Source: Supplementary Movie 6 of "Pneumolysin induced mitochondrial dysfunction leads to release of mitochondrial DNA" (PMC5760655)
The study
The authors expose cultured human alveolar epithelial cells and living human lung tissue to Streptococcus pneumoniae or to its purified pore-forming toxin, pneumolysin (PLY), and use live imaging to test what the toxin does to mitochondria and to the cells.

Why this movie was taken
It is the higher-dose condition (1.0 µg/ml PLY) of a set that also includes 0.1 µg/ml PLY and unstimulated cells. The cells are A549, a human lung alveolar epithelial line. Red is Rhod2-AM, a mitochondrial calcium sensor, brighter when calcium rises. Green is CellEvent Caspase-3/7 Green Detection Reagent, which reports caspase-3/7 activity. Grey is the transmitted-light (DIC) image. Single panel, confocal time-lapse, live at 37 °C. The printed clock runs from -60 s to 800 s; negative times are before toxin addition, and a "+ PLY" label marks frames with toxin. Scale bar 25 µm.

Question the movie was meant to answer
Do the mitochondrial calcium signal and the caspase-3/7 signal change after the toxin is added, and if so when, where and in which cells?

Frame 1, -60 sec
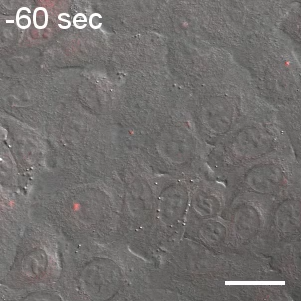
These A549 cells form a flat, nearly continuous epithelial sheet, and before toxin they are keeping calcium low in both cytosol and mitochondria. Intact cells hold cytosolic calcium near 100 nM, about ten-thousand-fold below the medium, using plasma-membrane and ER pumps. Polarised mitochondria draw in calcium through the uniporter when the cytosolic level rises. Pneumolysin threatens that gradient: it binds membrane cholesterol and assembles into large ring-shaped pores that can admit calcium. The experiment asks whether this calcium reaches the mitochondria, and whether caspase-3/7, the executioner proteases of apoptosis, become active.

At this baseline, Rhod2 is only a faint haze around most nuclei, consistent with low mitochondrial calcium, although uneven dye loading also affects brightness. A few cells are brighter, notably one at the upper left edge whose rounded spots may be nucleoli, where Rhod2 can collect. The isolated bright puncta, such as the one beside a large nucleus in the close-up, are probably trapped or aggregated dye rather than single calcium-loaded mitochondria. No caspase-3/7 signal is visible. Nuclei have smooth outlines and distinct nucleoli, and the cells remain spread without blebs, so the sheet looks healthy. The small refractile granules are probably lipid droplets or other storage vesicles.

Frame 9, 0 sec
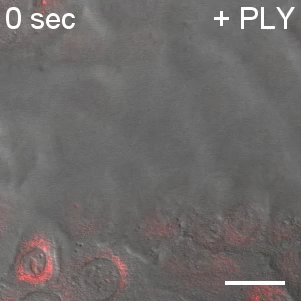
Until the toxin arrives the cells hold their calcium balance: Rhod2 stays low and steady from -60 to -10 s. In the first toxin frame, some cells already seem to be loading mitochondrial calcium. Rhod2 brightens into a granular ring around the nucleus of the lower-left cell and an arc beside its large-nucleus neighbour, while both nuclei stay dark. That pattern fits mitochondria clustered around the nucleus and taking up calcium through the uniporter, probably after calcium enters through the first pneumolysin pores.

The addition threw most of the field out of focus, so those cells cannot be judged. A confocal frame is drawn line by line and sharpness returns toward its lower edge, so the two readable cells were probably recorded last, as focus recovered. A shifted plane could account for part of the brightening, and fluid shear or ATP released by the disturbance could also raise calcium. No caspase-3/7 signal is visible, and the nuclei still in focus keep their outlines, so any calcium rise precedes detectable caspase activity here.

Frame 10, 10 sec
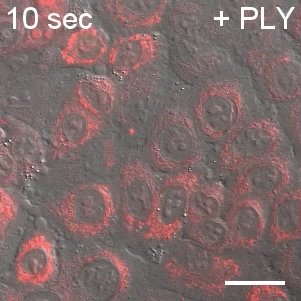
Mitochondria across most of the sheet are now loaded with calcium, within about 10 s of toxin addition, and the field's mean Rhod2 signal is roughly five times its baseline. With focus restored, cell after cell shows a granular Rhod2 ring around a darker nucleus, where baseline had only haze. The lower-left cell and its large-nucleus neighbour, already in focus at 0 s, strengthen their signal, so refocusing alone is an unlikely explanation.

The uniporter is held nearly shut by its MICU gatekeepers until nearby calcium reaches roughly micromolar levels, so such a broad response suggests a steep cytosolic rise. Pneumolysin pores probably supply it. In the set's lower-dose movie the addition disturbs focus in the same way, yet Rhod2 is still at baseline at 10 s, so shear or ATP release caused by the addition alone is unlikely. Several flat, spread cells remain dim, perhaps through fewer pores, better calcium clearance or less dye.

No caspase-3/7 signal is visible, and nuclei keep smooth outlines and clear nucleoli. A chain of smooth bulges at one left-hand cell margin could be early blebs, but needs following.

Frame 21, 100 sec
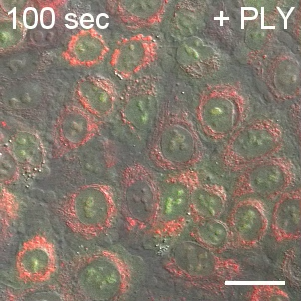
The cells keep their mitochondria loaded with calcium while the caspase-3/7 reporter lights up in their nuclei. Rhod2 rings persist for 90 s in most cells, favouring continuing entry through pores. In several, the rings break into coarser beads, suggesting mitochondrial rounding or swelling. The dark upper-left cell differs: its Rhod2, nucleoli included, falls back to its pre-toxin level by about 60 s. It may have removed its pores and pumped calcium out, as cells shedding toxin-bearing vesicles can [PMC9865450]; dye leakage is the alternative.

The reporter appears by about 30 s in the lower-central cell, the lower-left cell and a dim cell above, then spreads to most nuclei by 100 s. The dark cell and the lower-central cell's immediate neighbour, the holdout, gain no nuclear reporter. The holdout's mitochondria are loaded, so calcium loading alone does not set the timing.

This is strikingly fast for apoptosis, where caspase activation typically takes much longer. The signal is strongest in nucleoli, so probe entering through pores and binding RNA, or cleavage by another protease, is possible. Nuclei are not condensing, but the bulges at the left-hand margin round up into a cluster of small blebs by about 60 s, so the plasma membrane is visibly affected.

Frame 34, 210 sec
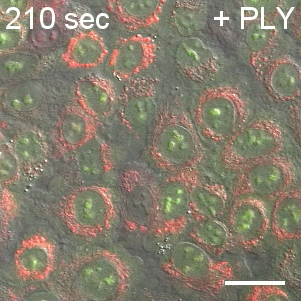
Nearly all the cells now carry the caspase-3/7 reporter in their nuclei, as the laggards catch up gradually over these 110 s. The flat upper-left cells, the upper-right cell and the large-nucleus cell beside the lower granules brighten step by step, mainly in nucleoli, while early responders change less. The flat cells do so with almost no Rhod2 ring, so strong mitochondrial calcium signal does not appear necessary, although poor loading or leaked dye could hide it.

The dark upper-left cell, which had returned to its pre-toxin Rhod2 level, abruptly brightens again at about 130 s and then declines slowly, still reporter-negative. Lost dye could not come back like this, so a second calcium entry after partial recovery is likely, perhaps through new or reopened pores. The holdout also stays negative, yet its Rhod2 thins around the nucleus and remains in clumps at its two ends. Its mitochondria may be retracting or losing calcium or dye.

Elsewhere calcium stays high, and mitochondria become more beaded, which fits swelling or fragmentation under sustained overload. Two larger rounded bodies, 7 to 8 µm across and faintly reporter-positive, appear beside cells left of the holdout from about 140 s and are probably blebs. In other experiments pneumolysin makes A549 cells shed vesicles through pore formation and a calcium rise [PMC8100145]. Nuclei remain uncondensed with clear nucleoli, unlike classical late apoptosis.

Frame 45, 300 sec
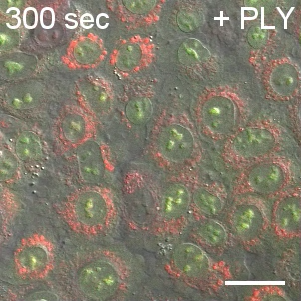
Mitochondria are breaking from connected networks into shorter, rounder pieces, and many begin to lose Rhod2 signal. The cell left of the reporter-negative holdout keeps strand-like mitochondria until about 250 s, then its ring becomes shorter, rounded pieces by about 290 s, although a focus shift near 275 s adds to that impression. This fits swelling and fragmentation under calcium overload. In the companion movies at this dose, TMRE and mitochondrial calcein both fall to about half within some 100 s, so depolarisation and permeability transition probably began before Rhod2 faded here. Rhod2 can therefore remain in mitochondria that are already failing. In that cell and the lower-left one, some nucleoli seem to gain Rhod2 by 300 s, perhaps because released dye binds there.

Several nuclei shrink modestly, become rounder and carry more diffuse caspase-3/7 reporter. They include weakly Rhod2-labelled cells and one of the strongly loaded, coarse-beaded upper cells, so contraction does not depend on low Rhod2. They stay smooth and unfragmented, so ion imbalance or early condensation are both possible. The largest nuclei barely shrink.

The holdout remains reporter-negative as its mitochondrial signal fades at the lower end, so mitochondrial decline and reporter signal still come apart.

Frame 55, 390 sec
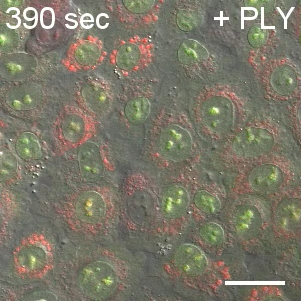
Mitochondria in many cells are losing the Rhod2 signal they had held since toxin arrival. Over these 90 s the beaded rings fade gradually by 40 to 50% in the cell left of the holdout and the right-edge cell. The two upper cells with coarse, separated beads lose about a quarter, and the cell below them keeps nearly all its ring signal. That unevenness makes bleaching alone unlikely. In the left and right-edge cells, nucleoli gain Rhod2 as the rings dim, which suggests dye is escaping mitochondria and binding nucleolar RNA. Permeability-transition pores or loss of membrane potential could cause this, so the fading need not mean that cytosolic calcium is recovering.

Small nuclei in weakly labelled cells, including two right of the holdout, continue to shrink and smooth while their caspase-3/7 reporter becomes more diffuse. They remain unfragmented, so condensation without classical apoptotic breakup is all that is visible.

The holdout stays reporter-negative. So does the dark upper-left cell, whose margin now carries a rounded, bleb-like bulge while its nucleolar Rhod2 stays nearly level, suggesting membrane damage without detectable reporter.

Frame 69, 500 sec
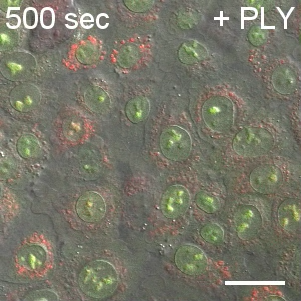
Dye now begins to accumulate in the nucleoli of the cell below the coarse-beaded pair, one of the last to keep a nearly continuous Rhod2 ring. Between 400 and 500 s its nucleolar Rhod2 rises by about half while its nucleolar reporter hardly changes and a faint haze surrounds the nucleus. That supports dye leaving damaged mitochondria and binding nucleolar RNA, probably through permeability transition or loss of membrane potential. Its ring itself dims and looks more beaded in a single step at 400 s, when the whole field changes focus, and then barely fades, so fragmentation at this moment is not secure. The two coarse-beaded cells also step down at 400 s and then fade only slowly, so swollen mitochondria can still retain dye, and perhaps calcium, for minutes.

The caspase-3/7 reporter has largely plateaued: no clear new responder appears, and the holdout still shows none, while the flat upper-left cells brighten slowly. The focal step blurred the holdout's nucleus and several others, so their apparent fading or size changes cannot be read as damage. Nuclei still in focus stay smooth and unfragmented. A faint rounded bulge beside the cell below the pair may be a membrane bleb, but the focal change could have revealed it. Mitochondrial dye loss is therefore continuing without visible apoptotic breakup.

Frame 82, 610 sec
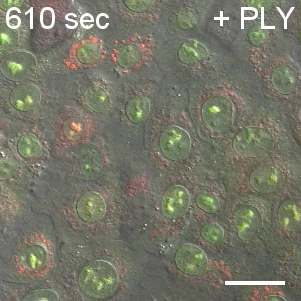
Mitochondria are still giving up Rhod2, and the late cell below the coarse-beaded pair now shows most clearly where the dye goes. As its ring fades into a dim, granular haze, its nucleoli brighten steeply with Rhod2 until about 580 s and then hold, while their reporter signal stays level. Bleaching or overlap from the reporter cannot explain that gain, so dye probably leaves the mitochondria and binds nucleolar RNA. In the cell left of the holdout, which lost its ring earlier, nucleolar signal is steady over this interval, so dye already bound there is not obviously escaping.

The lower-left cell's ring also dims, by about a third, while the coarse-beaded pair loses signal more slowly, so mitochondria still fail at different rates.

The caspase-3/7 reporter stays near its plateau. The holdout and the dark upper-left cell remain negative, although the holdout keeps only a granular Rhod2 clump at its upper end. Nuclei stay smooth and unfragmented, and cells remain attached, so there is still no visible apoptotic breakup.

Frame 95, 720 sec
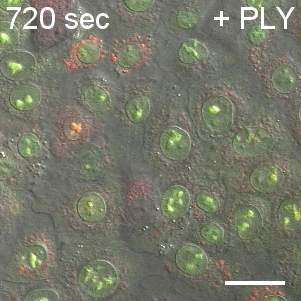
The mitochondria keep losing Rhod2 slowly, with no new phase of injury. The lower-left cell fades most, losing about half its ring signal and thinning to a few beads over about 110 s, and the granules around several right-hand nuclei become faint. The coarse-beaded pair loses about a fifth, so its swollen mitochondria still hold dye, and this slow tail probably combines leakage with some bleaching.

In the late cell below that pair, the perinuclear granules soften into a more even haze while nucleolar Rhod2 stays bright. Its dye is therefore no longer confined to mitochondria, and its signal should not be read as mitochondrial calcium.

The holdout keeps its remaining clump at nearly constant brightness as the clump draws closer over its nucleus, perhaps because this cell still retains dye or has partly limited its damage. It and the dark upper-left cell stay negative for the caspase-3/7 reporter. Elsewhere the reporter holds its plateau in smooth, unfragmented nuclei. A few smooth, rounded bulges at cell margins on the left look clearer and may be blebs, but the cells stay spread, so apoptotic breakup is still not visible.

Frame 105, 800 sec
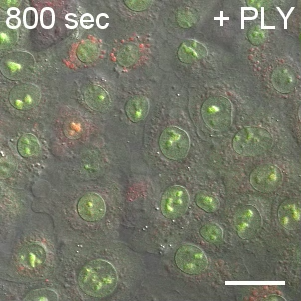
The injured cells have reached a near-steady state of slow dye loss. The coarse-beaded pair keeps its swollen mitochondria with 10 to 20% less Rhod2, while the late cell below holds its nucleolar dye as the surrounding haze thins slightly. The clearest further losses are in the beads beside the lower-right nucleus and in the last beads of the lower-left cell. Both were already fading, so they are probably still leaking dye.

The caspase-3/7 reporter stays on its plateau, and the holdout and dark upper-left cell finish negative. One rounded bulge at a left-hand cell margin has a sharper outline, probably a bleb. Nuclei are smooth and unfragmented, many are smaller than in the first minutes, and the cells stay attached.

Across the movie, mitochondrial Rhod2 rises within about 10 s, reporter signal follows from about 30 s, blebs round up by about 60 s, and mitochondria bead and lose dye over minutes while many nuclei contract. That order fits pore-driven calcium overload damaging mitochondria, but the reporter's speed and nucleolar pattern leave true caspase activation unproven; a caspase inhibitor would test it.

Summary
A549 cells normally keep cytosolic calcium far below that of the medium, and their mitochondria take it up when it rises steeply. Pneumolysin is known to form large pores in cholesterol-containing membranes, which probably breached this barrier here. Before toxin (-60 to -10 s), Rhod2 was low and no caspase-3/7 reporter was visible. Some cells brightened in the blurred 0 s frame, and by 10 s most showed mitochondrial Rhod2 rings. The reporter appeared in nuclei from about 30 s, reached most cells by 100 s and nearly all by 210 s, then changed little except in the slowly brightening flat cells. Blebs rounded up at some cell margins by about 60 s. Mitochondria became coarser beads (100 to 300 s) and lost Rhod2 at different rates to 800 s. This fits swelling, fragmentation and dye release, probably through permeability transition or lost membrane potential. Many nuclei shrank and became smoother, but none fragmented. The cells stayed attached, so lethal injury is likely but unproven.

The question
Both signals change after toxin, and the movie answers when and where clearly. Mitochondrial Rhod2 is low at -60 s, high around most nuclei by 10 s, still high at 100 s, and declining from about 300 s to 800 s; a focus step at 400 s exaggerates part of that decline. The reporter follows in nuclei, strongest in nucleoli: absent at 10 s, widespread at 100 s, nearly universal by 210 s. The holdout and the dark upper-left cell finish negative at 800 s.

The companion movies support toxin as the cause. Unstimulated cells show neither change. At 0.1 µg/ml, Rhod2 is unchanged at 10 s, roughly doubles by 50 s and returns near baseline within several minutes, and no reporter appears by 800 s. Meaning is only partly answered: late Rhod2 loss need not mean falling calcium, and the rapid nucleolar reporter does not prove caspase-3/7 activation or that calcium triggered it.

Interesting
First, the reporter brightens within a minute or two and concentrates in nucleoli. Uncleaved probe or another protease's product may be binding RNA in permeabilised cells; I am moderately confident that caspase activity alone does not explain it, although pore-forming toxins can activate caspases in respiratory epithelial cells [PMC5895757]. Caspase inhibition, caspase-3/7 knockout and a membrane-impermeant dye would test this.

Second, the two reporter-negative cells handle calcium differently. The holdout loads mitochondrial calcium, then gathers its remaining Rhod2 at one end. The dark upper-left cell returns to its pre-toxin Rhod2 level by about 60 s, brightens abruptly at about 130 s, and declines again. Membrane repair followed by new pores would explain this, and would also keep probe out, but that is a guess. Labelled pneumolysin with an annexin repair marker would help.

Third, nucleolar Rhod2 rises as the ring fades, most clearly in the late cell between 450 and 580 s. In companion movies at this dose, TMRE and mitochondrial calcein fall to about half within some 100 s, minutes before Rhod2 fades here. Rhod2 may thus linger in failing mitochondria before it leaks. Imaging TMRM in the same cells, with and without cyclosporin A, and repeating with a genetically encoded mitochondrial calcium sensor would separate dye movement from calcium.

